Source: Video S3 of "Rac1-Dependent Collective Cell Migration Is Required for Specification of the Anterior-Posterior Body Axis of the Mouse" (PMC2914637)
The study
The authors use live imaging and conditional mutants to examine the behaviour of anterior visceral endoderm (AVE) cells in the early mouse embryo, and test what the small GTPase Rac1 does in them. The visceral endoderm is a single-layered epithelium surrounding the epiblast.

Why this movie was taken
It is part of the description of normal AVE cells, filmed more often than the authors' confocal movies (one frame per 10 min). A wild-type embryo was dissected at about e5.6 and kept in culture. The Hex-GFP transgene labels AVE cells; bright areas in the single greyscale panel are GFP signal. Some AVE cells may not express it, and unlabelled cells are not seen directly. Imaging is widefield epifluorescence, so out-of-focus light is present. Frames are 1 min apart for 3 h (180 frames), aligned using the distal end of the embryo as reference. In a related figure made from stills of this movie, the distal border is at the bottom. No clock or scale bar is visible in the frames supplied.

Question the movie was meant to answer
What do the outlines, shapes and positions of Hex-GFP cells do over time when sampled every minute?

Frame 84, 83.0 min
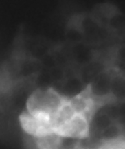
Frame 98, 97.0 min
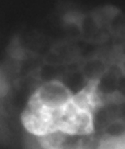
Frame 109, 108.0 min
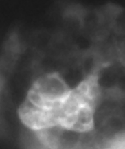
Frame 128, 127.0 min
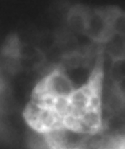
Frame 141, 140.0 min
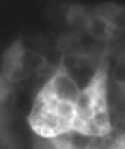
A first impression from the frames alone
The 'dome-bearing cell' may be two overlapping Hex-GFP cells, with the bright middle zone as their overlap. Seen: a cleft divides the dome from the distal flank lobe repeatedly between 75 and 112 min. At 148-173 min a bright middle zone still meets a dimmer distal lobe along a sharp, stepped edge, giving roughly three brightness levels (weak front, bright middle, intermediate lobe). In widefield, signals from stacked cells add. Inference: a proximal cell may overlap a distal one, giving a tilted or shingled arrangement within the epithelium. The later notes treat this mass as one cell without resolving the earlier cleft. Overlap would also change the meaning of the distal 'sag' and of the apparent elongation, since two bodies could be sliding apart.

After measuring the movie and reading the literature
One glowing blob is probably two touching cells
In one mouse embryo movie, a bright mass that could be taken for a single migrating cell is probably at least two neighbouring cells, as the paper's own tracking figure already implies, but whether its brightest zone is where they overlap remains unproven.

Tests first: membrane labelling with z-stacks would settle whether cells overlap here and cannot be run. The test that could be run, whether the middle zone equals front plus lobe, came out against exact overlap late in the movie (0 of 15 frames within 10%) and mixed for the early bright spot (11 of 23).

Anterior visceral endoderm cells crawl within a single-layered epithelium and push basal projections under neighbours. The first reader proposed that a mass resembling one dome-bearing cell is two overlapping cells.

The observation holds for this one mass. The dome starts as a separate round outline. A cleft parts it from the flank lobe at frames 76-113. A dark band inside the flank edge runs from there through all 93 frames to 180. A control on the right cell gives a similar band, apparently from vacuoles, so this is only supporting evidence. Three brightness levels are present late: front 113, middle 185, lobe 146, background 46, with the middle brightest in 15 of 15 frames.

At least two cells is likely (0.82). Figure S7, from this movie, tracks cells 1 and 7 separately; transferred by eye, they end in the dim front and the lobe. Video S1 has one similar pair painted as two cells.

That the middle zone is their overlap is untested in mechanism and less likely than not (0.28). Besides the additivity result, middle-zone vacuoles stay in place while the zone's upper edge retreats. One painted single cell in Video S6 shows a smooth front meeting a dimmer vacuolated rear along a straight line, so the middle/lobe step needs no second cell. The unknown display curve leaves room: a power of about 1.8 would make the late zone additive. I prefer a dim front cell abutting a bright distal cell whose lower part is vacuolated.

The biology is not new. The source says leading sides are 'basally located and partially covered by the cell in front' and that some cells are mostly hidden (Figure 5D-E). PMC3042994 describes basal projections overlapping non-AVE cells ahead. Figure S6, linked to this culture, does not resolve the mass. What remains is a caution for this movie: elongation measured across the whole mass probably mixes two cells.

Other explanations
(a) Preferred, 0.54: two abutting cells; middle and lobe belong to one distal cell. For: Video S6 frames 9 and 13, stationary vacuoles, vacuolated lobe, differing Hex-GFP levels between painted cells in Video S1. Against: does not by itself explain why the cleft band runs toward the middle/lobe step, though vacuoles can mimic the band.
(b) Overlap of two cells makes the middle zone, 0.28: evidence as above.
(c) One snail-like cell, thin dim lamella and thick body (Figure 8D), 0.15. For: one painted cell can hold a brightness step. Against: cleft, early separate outlines, two tracks in S7. In S6 the painted cell's front is the brighter part, opposite to the dim front here.
(d) Focus or display artefact, 0.03: levels persist over 15 of 15 late frames.

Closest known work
Nearest: PMC2914637 (source; passages and figures opened). Same: tilted Hex-GFP cells partly covered by the cell in front, and this very mass tracked as more than one cell. Left as new: only the unproven assignment of the bright zone to overlap. PMC3042994 (passages opened): basal projections of AVE cells seen 'overlapping' with VE cells ahead; there the cells ahead are non-AVE. PMC3274502 (opened by keyword, no match; abstract only): AVE intercalation with epithelial integrity kept. PMC11511681 (passages opened): no matching passage on AVE cell overlap. PMC4216468, PMC5450328, PMC6553843: listed openings only, not opened.

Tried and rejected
Against my reading or inconclusive: late additivity failed in 15 of 15 frames at a 10% tolerance, early spot passed in 11 of 23 but without covariation; no known overlap with independent ground truth was available as an additivity control. Right-cell control shows a vacuole band like the cleft band. Rigid two-body sliding not shown. Single-cell step in Video S6 weakens overlap. Outline concavity was too noisy as a cleft measure. Lobe tracking unreliable (minimum correlation 0.28). Track ends in S7 were transferred by eye, not registered by program. Micrometres avoided: the S7 scale bar and stated rate seemed hard to reconcile.

